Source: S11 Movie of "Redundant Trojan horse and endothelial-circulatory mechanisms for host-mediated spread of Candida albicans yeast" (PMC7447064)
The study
The authors inject fluorescent C. albicans into the yolk sac of transparent zebrafish larvae, film fungi and host immune cells, and test the roles of macrophages, neutrophils and blood flow by disabling each.

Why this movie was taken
It belongs to the experiments on which cells express the inflammatory cytokine gene tnfa. The larva is Rac2-D57N/Tg(tnfa:EGFP): neutrophils are red and defective in leaving the bloodstream; green reports tnfa expression. Clodronate liposomes were injected before infection to ablate macrophages. The fungus is a yeast-locked strain; cyan is presumably this yeast (colour not stated in the caption). Top panel: red and green fluorescence. Bottom panel: the same view with cyan and transmitted light added. Confocal time-lapse starting about 32 hours post infection; the printed clock runs from 56 s to 7 h 22 min, about 2.3 min per frame if evenly spaced. Scale bar length not stated.

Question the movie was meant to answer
In a larva given clodronate, do any cells change tnfa reporter expression during infection, and if so when and where?

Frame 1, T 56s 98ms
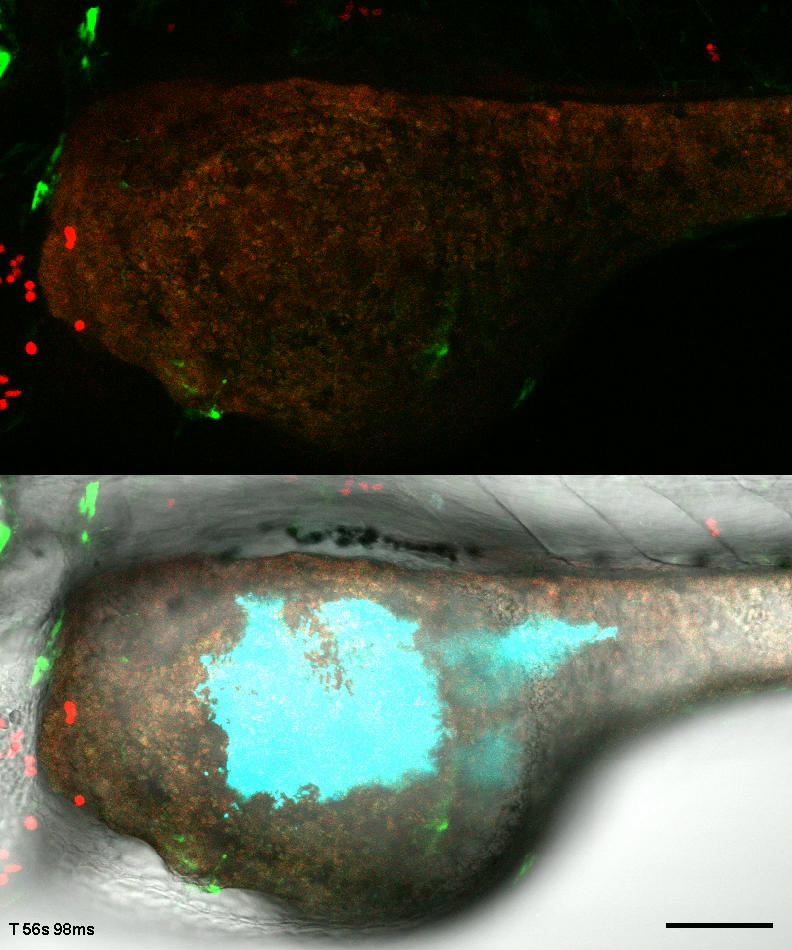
The yolk sac of this larva holds a dense mass of *C. albicans* (presumed from its fluorescence) about 32 hours after infection. The yeast fill much of the central yolk, with a tongue reaching toward the yolk extension and a few loose yeast already scattered off the mass's lower front edge. Locked in the yeast form, they should spread by budding rather than by invasive hyphae. A faint patch in the trunk above the yolk could be escaped yeast, but one frame cannot establish that.

Normally, macrophages and neutrophils crawl to such a site, and activated macrophages, among other cells, can switch on tnfa. Here clodronate should have removed most macrophages, and Rac2-D57N, a dominant negative expressed under a neutrophil promoter (PMC10863406), hampers neutrophil exit from blood. The movie asks which cells, if any, still change tnfa expression.

The neutrophils are mostly rounded and gather at the front of the yolk, probably in blood around the heart and anterior yolk circulation, with a few in the trunk; one elongated body on the front yolk is probably two cells pressed together. None clearly touches the main fungal mass. The tnfa reporter is already on in elongated cells along the front margin and in small, irregular or branched cells along the lower yolk, one just below the mass. The study's companion larva with macrophages left intact shows similar reporter-positive patches at its front margin and lower yolk, away from its yeast, so many of these are probably background expression, though surviving macrophages are not excluded. The yolk's grainy glow is probably autofluorescence, so only discrete bright cells count as reporter expression.

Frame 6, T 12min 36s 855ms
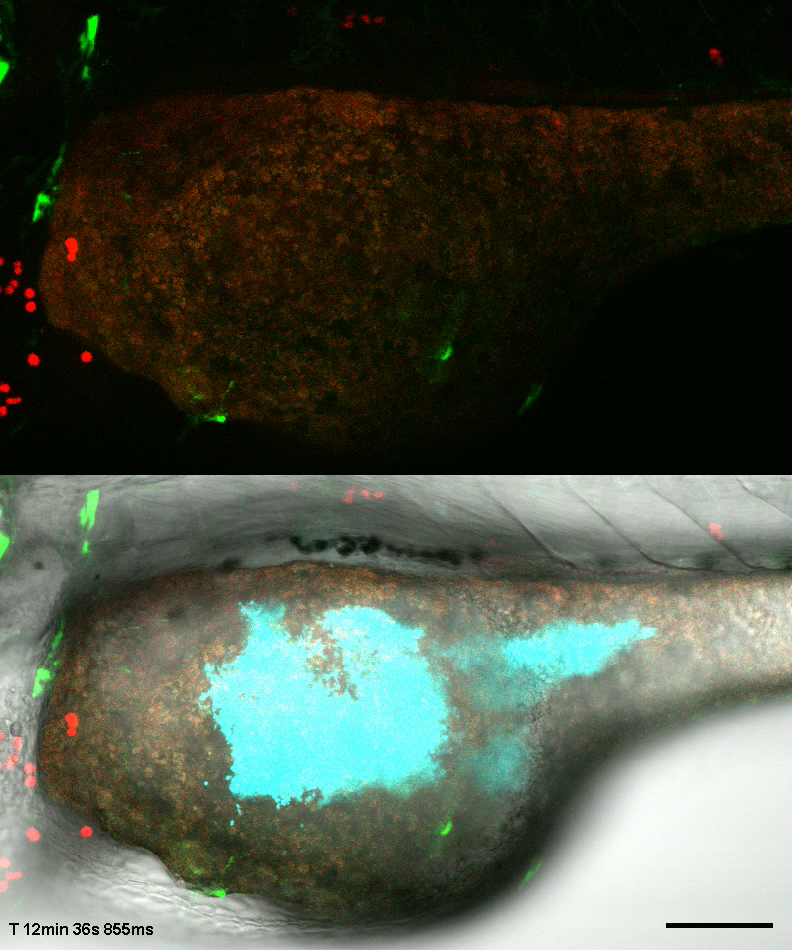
The yeast tongue reaches further along the yolk extension while the main fungal mass keeps almost the same outline. Its tip gains about a third of a scale bar in under 12 minutes, beyond the sideways drift of the larva. Yeast typically need an hour or more to double, so budding at the tip cannot readily account for this. The larva is still settling throughout these minutes, and yolk granules beside the tongue barely shift, so more of the tongue may be tilting into the imaged plane, or settling may press the yeast forward locally. The faint yeast-marker patch in the trunk loses about a third of its signal over the same minutes while staying put, which also fits a change of depth better than cells leaving.

No new cell switches on tnfa. The labelled cells along the front margin and lower yolk stay in place, with only small changes in shape. This is too short for much new GFP to accumulate, so their signal reflects earlier expression.

Most neutrophils remain rounded and in place. One slips about a quarter of a scale bar down the front yolk margin, still round, so slow displacement in or beside blood is as plausible as crawling. None approaches the fungus.

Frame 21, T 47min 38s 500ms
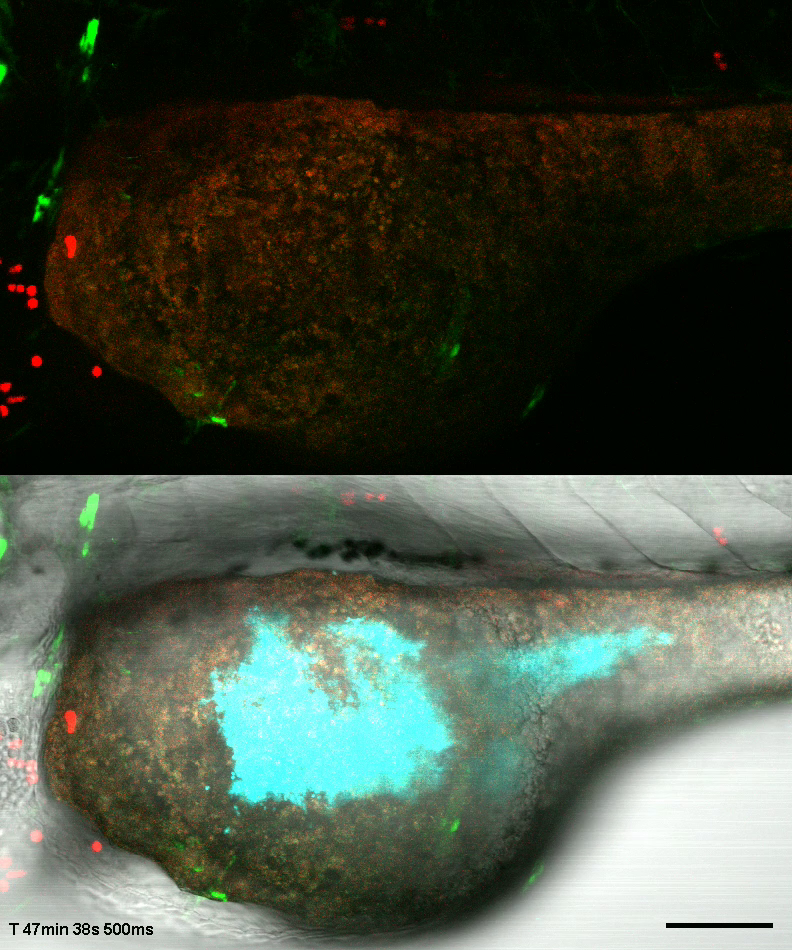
The yeast tongue has nearly stalled. Its tip gains only about a tenth of a scale bar in 35 minutes once larval drift is discounted, mostly late in the interval, against a third in the previous 12. The larva stops settling early in this interval and the surge stops with it, so a change in depth or settling pressure explains that surge better than growth. The tongue's base also dims and narrows, and the main mass loses about a tenth of its dense area as the cleft in its upper edge opens, as if yeast there thinned out or left the focal plane. The trunk patch fades almost completely. A tiny yeast-marker speck now shows at the upper yolk margin; it may be an escaped yeast or one drifting into focus.

No new cell turns on tnfa, although 47 minutes begins to allow detectable GFP. The positive cell below the mass becomes more compact but stays put, so it is not visibly hunting yeast.

The neutrophil on the lower front margin slips a little further early on, then stops. The elongated body at the front of the yolk keeps the shape it had at the start, so whatever presses those neutrophils together is stable. None approaches the fungus, as expected with defective Rac2.

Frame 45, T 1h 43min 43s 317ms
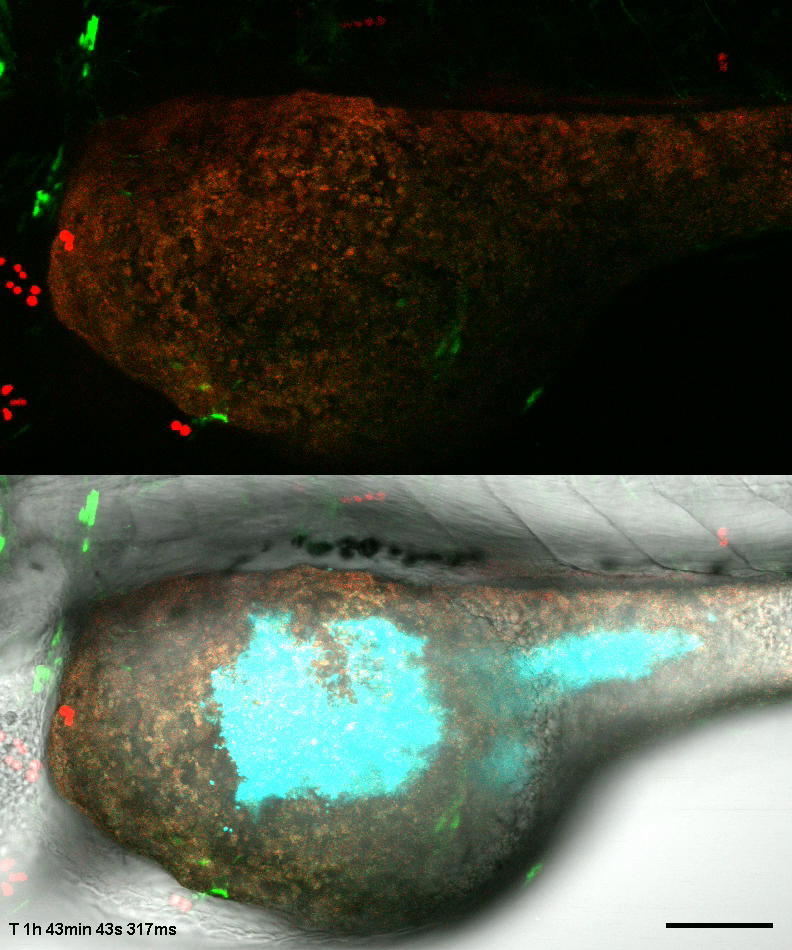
The yeast are gaining ground mainly in the tongue, which thickens and advances about a quarter of a scale bar beyond larval drift, mostly between about 1 h 6 min and 1 h 25 min. This interval could allow roughly one budding cycle, so growth may contribute. Yolk granules beside the tongue shift by only about a twentieth of a scale bar, so the visible yolk is not carrying it bodily; local or deeper flow, or yeast coming into focus, remains possible. A separate diffuse patch behind the main mass also brightens, through growth or yeast shifting into focus, while the main mass hardly expands.

Two rounded neutrophils at the lower front margin move along the yolk's underside. One sets off first and draws level with the other, then both travel on, the second covering about nine-tenths of a scale bar in under ten minutes. They stop touching each other beside a tnfa-positive cell that was already on. They advance frame by frame, far slower than free blood flow, so slow drift or rolling in fluid, or crawling, is likelier than being swept along; their round shape argues against vigorous crawling. They remain far from the main mass. At the front yolk the elongated neutrophil body bends but does not come apart.

No cell clearly turns on tnfa. The positive cell below the mass dims and breaks into small spots; since GFP is long-lived, a change of shape or depth is likelier than shutdown.

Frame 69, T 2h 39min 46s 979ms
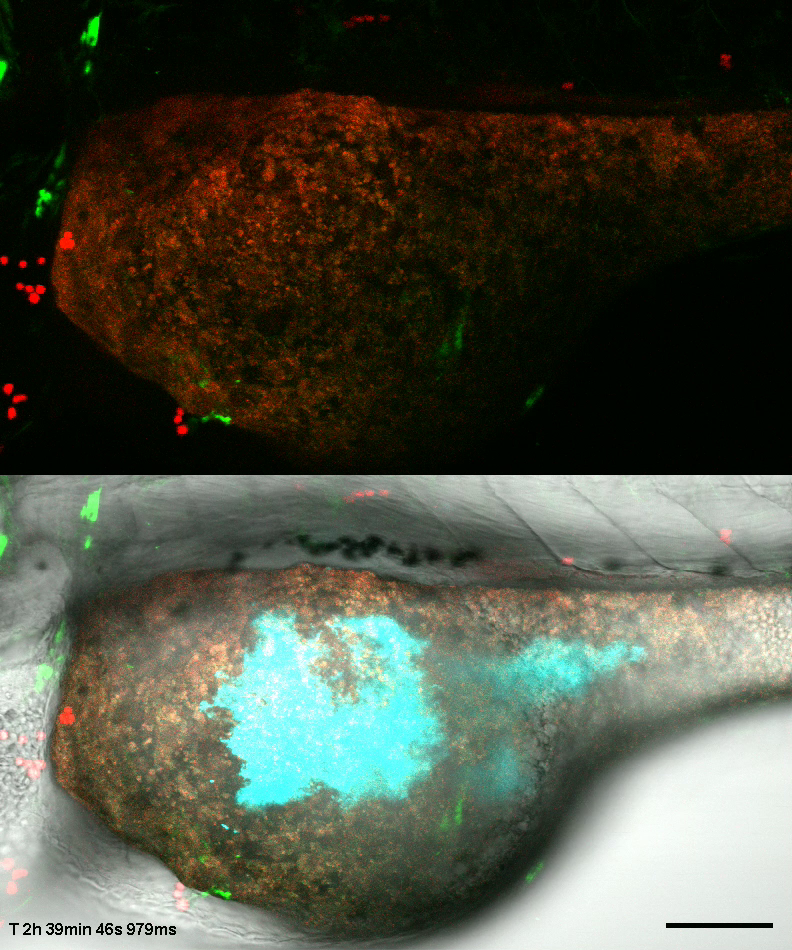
The yeast tongue retreats along the yolk extension by about half a scale bar, mostly between 1 h 53 min and 2 h 12 min, and has stopped by about 2 h 30 min. It also dims and thins, and the diffuse patch behind the main mass fades slightly. Yeast cannot retract and no labelled leukocyte is at the tongue to clear them. Yolk granules beside the tongue do not move back with it, so yeast slipping out of the focal plane is likelier than a bulk backflow of yolk, though local flow around the yeast is possible. This weakens the case that growth drove the last advance. The main mass loses a little area.

A rounded neutrophil appears in the trunk just above the yolk at about 2 h, slides about a seventh of a scale bar toward the yolk extension over the next seven minutes, and then stays put. It probably arrived in blood and lodged in a vessel, although the vessel itself is not labelled. The pair under the yolk is joined by a third neutrophil that shows up abruptly beside it at about 2 h 21 min, between one frame and the next, so it probably drifted in or rose into focus. None heads for the yeast.

No new cell switches on tnfa, even with enough time for GFP to accumulate. The positive cell below the mass becomes more elongated in place, supporting a change of shape or depth rather than shutdown.

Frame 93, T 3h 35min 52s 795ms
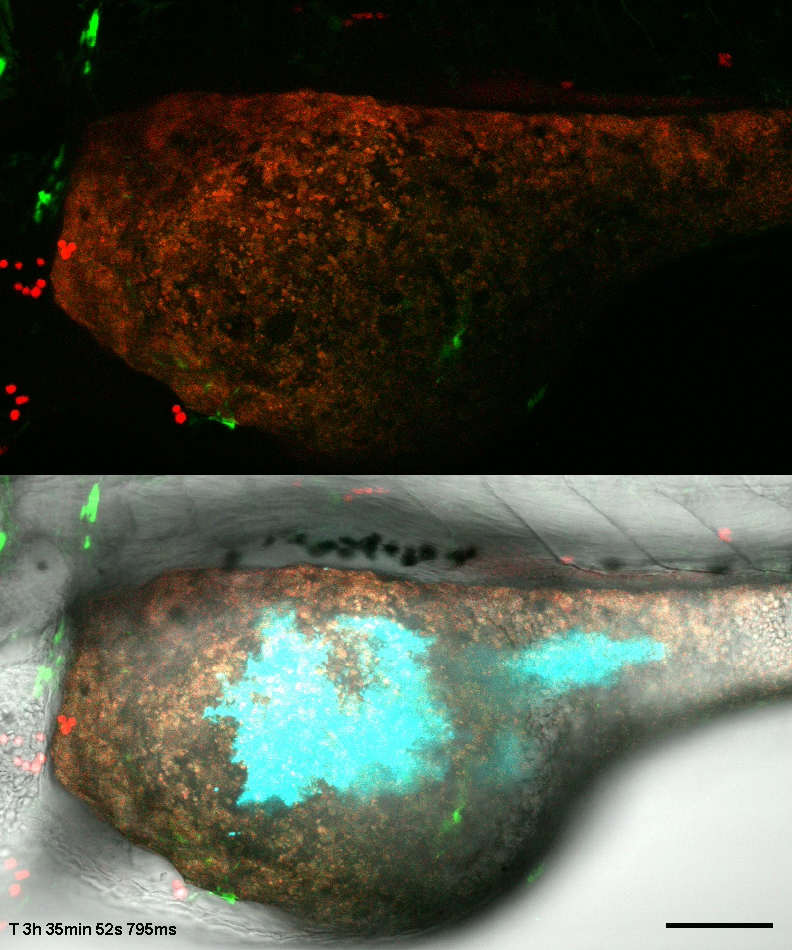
The yeast tongue moves back along the yolk extension, regaining about a fifth of a scale bar of the half it lost, mostly after about 3 h 17 min. It also brightens and sharpens. Advance, retreat and return fit yeast moving in and out of the focal plane better than steady growth. Yolk granules beside the tongue shift tailward by only about a twentieth of a scale bar, so visible yolk movement explains little of it. The main mass's rear edge bulges slightly the same way late on while its front edge holds, so a local push may act on both; some budding could add to this.

The tnfa-positive cell below the mass gathers into a compact, brighter body with a thin trailing process, starting near 3 h. It stays in place, so its GFP is probably concentrating or coming into focus, although higher expression cannot be excluded. The rearmost positive cell on the lower yolk instead dims by about a third without moving, so the two do not change together. No previously negative cell switches on.

At the front yolk, the clustered neutrophils now show as three touching rounded cells. Under the yolk, only two remain distinct beside the tnfa-positive cell, which reshapes its processes. No neutrophil approaches the yeast.

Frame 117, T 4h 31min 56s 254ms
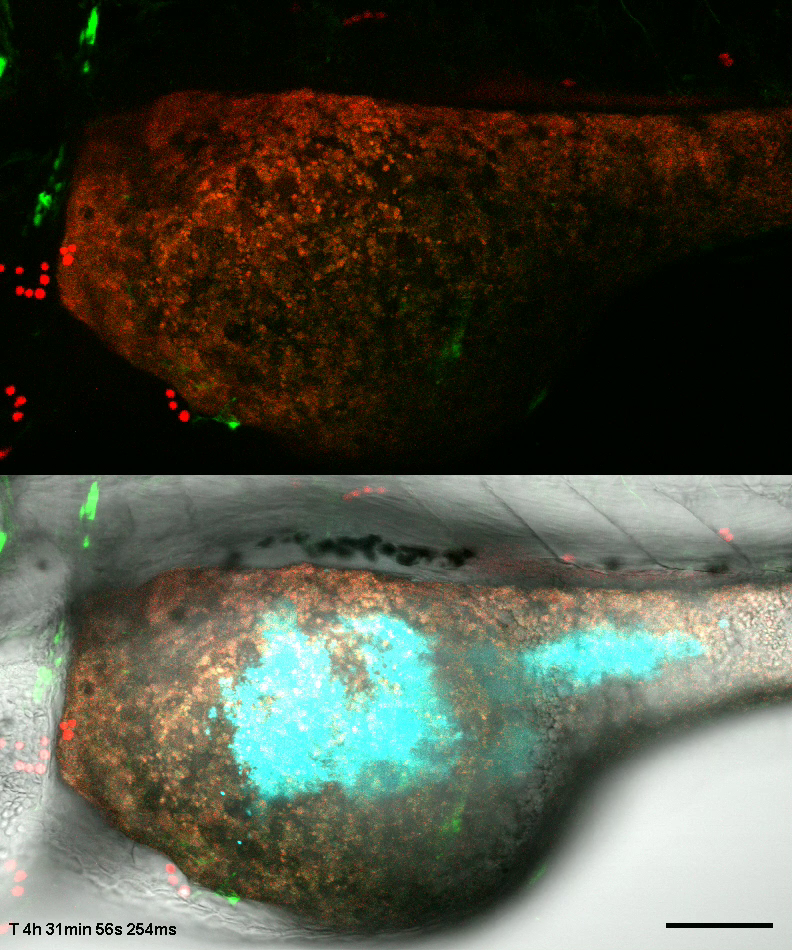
The yeast tongue keeps advancing along the yolk extension, gaining about a third of a scale bar beyond larval drift at a fairly steady pace, and a small separate yeast spot now lies ahead of its tip. Its base shifts the same way by less, so the tongue both moves and lengthens. The main mass's front edge draws back, leaving specks of yeast detached from its projections, while its rear edge edges backward. The shared direction suggests a common push toward the tail. Most yolk granules just above the tongue move by about a twentieth of a scale bar at most, so the push is confined to deeper yolk or to the space the yeast occupy; budding may add to the lengthening.

The tnfa-positive cell below the mass dims and becomes diffuse again from about 4 h, undoing its earlier brightening. This argues that shape or depth, rather than rising expression, caused that peak. The rearmost lower-yolk cell fades further in place, which could be lost focus, bleaching or falling expression. No previously negative cell switches on.

Under the yolk, three rounded neutrophils are now distinct. They spread along the margin near the tnfa-positive cell, whose processes shorten. Neutrophils at the front rearrange locally, and none approaches the yeast.

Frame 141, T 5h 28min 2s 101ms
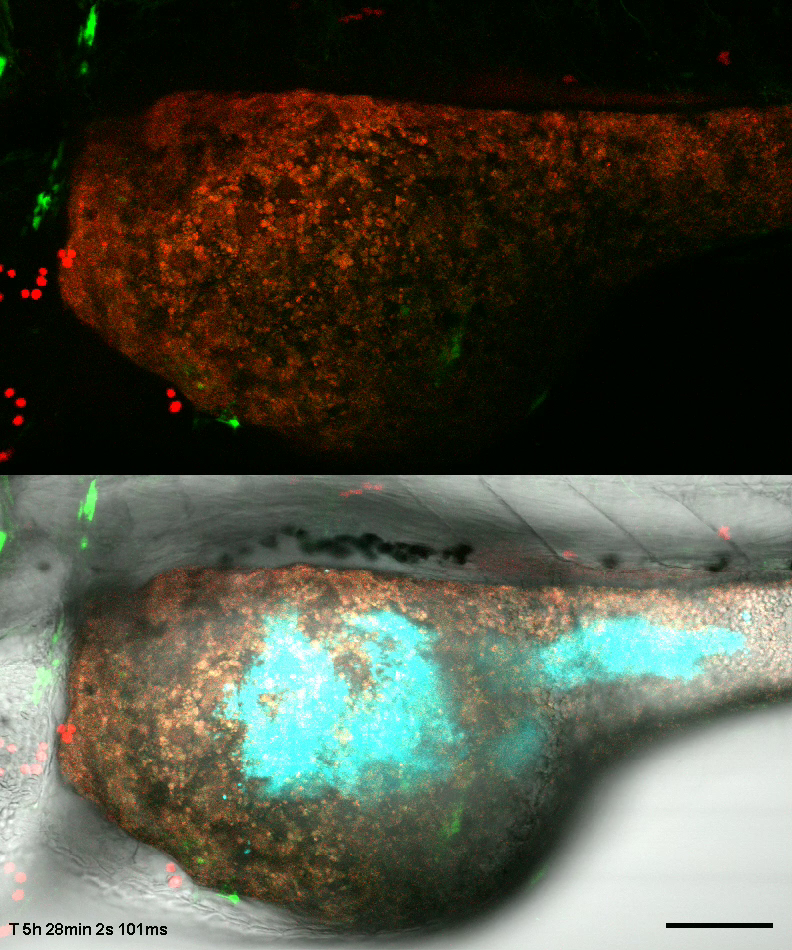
The yeast tongue extends about another third of a scale bar along the yolk extension at a fairly steady pace. Its tip gains on the separate yeast spot ahead, now just beyond it, and its base shifts the same way by less than half as much. The detached spot itself moves tailward by about a fifth of a scale bar, so something carries yeast that the tongue's own budding cannot be extending. Yet the yolk granules above them hardly move, so the flow must be local or deeper. Stretching, budding or more yeast entering the focal plane could explain the rest of the lengthening. The main mass loses a few per cent of its dense area; its lower rear edge blurs and fades, probably as yeast shift in depth or move away.

No previously negative cell switches on tnfa. The positive cell below the mass stays in place with little net change, and the brightest front-margin cells hold their signal.

Three neutrophils stay distinct under the yolk until nearly 5 h 20 min, then two overlap so that only two show, leaving a wider gap to the nearby tnfa-positive cell. Neutrophils at the front shuffle locally, still rounded. None approaches the yeast, so tongue extension continues without visible neutrophil contact.

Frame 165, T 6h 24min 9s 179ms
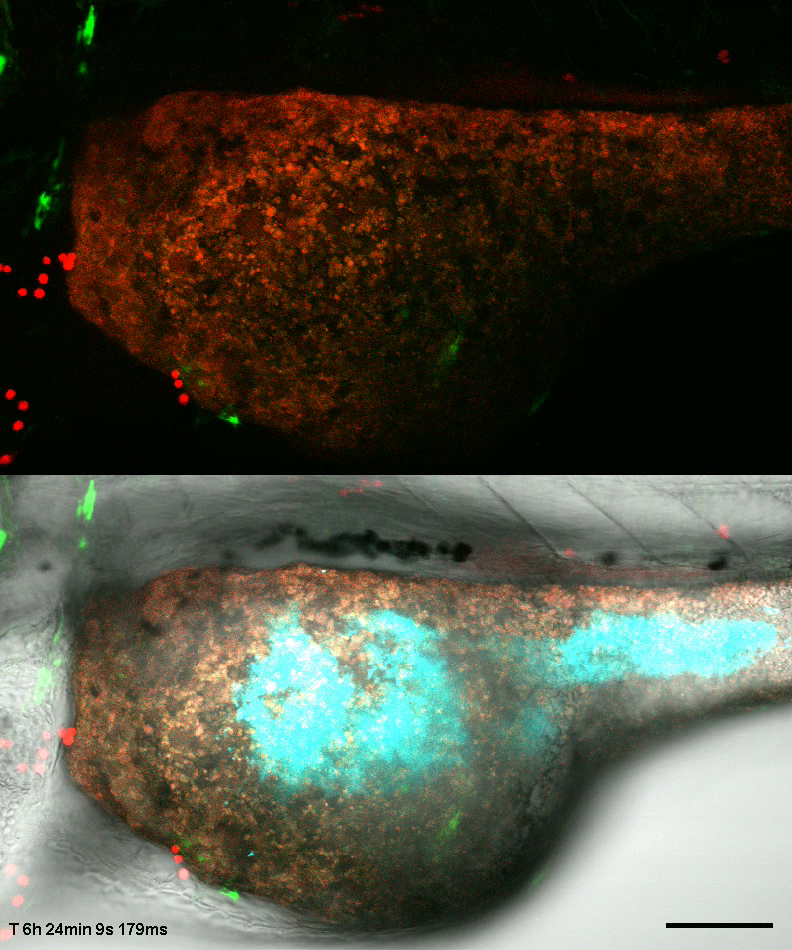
The yeast tongue advances steadily by about 0.3 of a scale bar along the yolk extension, its base follows by roughly half as much, and the detached spot ahead moves with it by about a quarter of a scale bar. The tongue is therefore mostly shifting, with some lengthening, which favours transport over budding as the main cause. Yolk granules just above it still barely move, so the transport is local or deep rather than a slide of the whole yolk. The main mass slides slightly backward and shrinks: its dense area falls by about a tenth and the cleft through it widens, while the front yolk surface recedes a little as trunk landmarks stay put. Yolk absorption or changing pressure may be squeezing contents tailward.

Under the yolk, a third rounded neutrophil reappears by about 5 h 37 min, lined up with the other two along the margin, so it was probably hidden by overlap or depth. All three stay at the surface, and neutrophils at the front only shuffle.

No previously negative cell clearly switches on tnfa. The positive cell below the mass remains elongated and in place, and the other positive cells change little, so more than six hours of nearby infection have brought no visible new tnfa response here.

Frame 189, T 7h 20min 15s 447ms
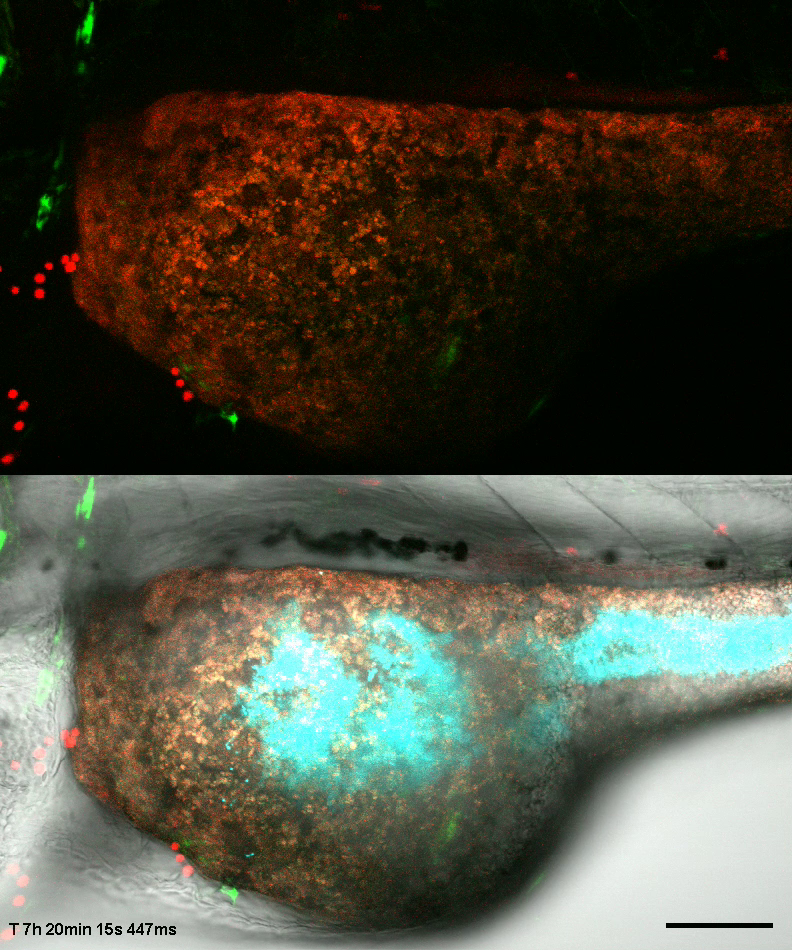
The main mass keeps losing ground in this plane: its dense area falls by nearly a tenth more, its rear lobe blurs and the cleft between its two lobes deepens. Loose yeast off its lower front, present in small numbers from the start, become more numerous and form a loose string by the end. Budding and separation at the mass's edge could release them, but they could equally have been left behind as the mass shrinks or carried into focus. The tongue's tip leaves the field, so its advance can no longer be measured. Its base moves the same way by about a tenth of a scale bar and thins in patches, which again fits yeast being shifted tailward.

Under the yolk, the three neutrophils stay rounded and lined up. The three at the front yolk stay pressed together while their neighbours spread apart. None visibly reaches the mass, as expected if Rac2-deficient cells cannot leave blood.

No previously negative cell switches on tnfa. The positive cell beside the three neutrophils puts out a short new process away from the yolk at about 6 h 45 min, so it is alive and possibly a surviving macrophage, though unproven. Within this view, tnfa expression was already established when filming began, and over seven hours no new responder appeared.

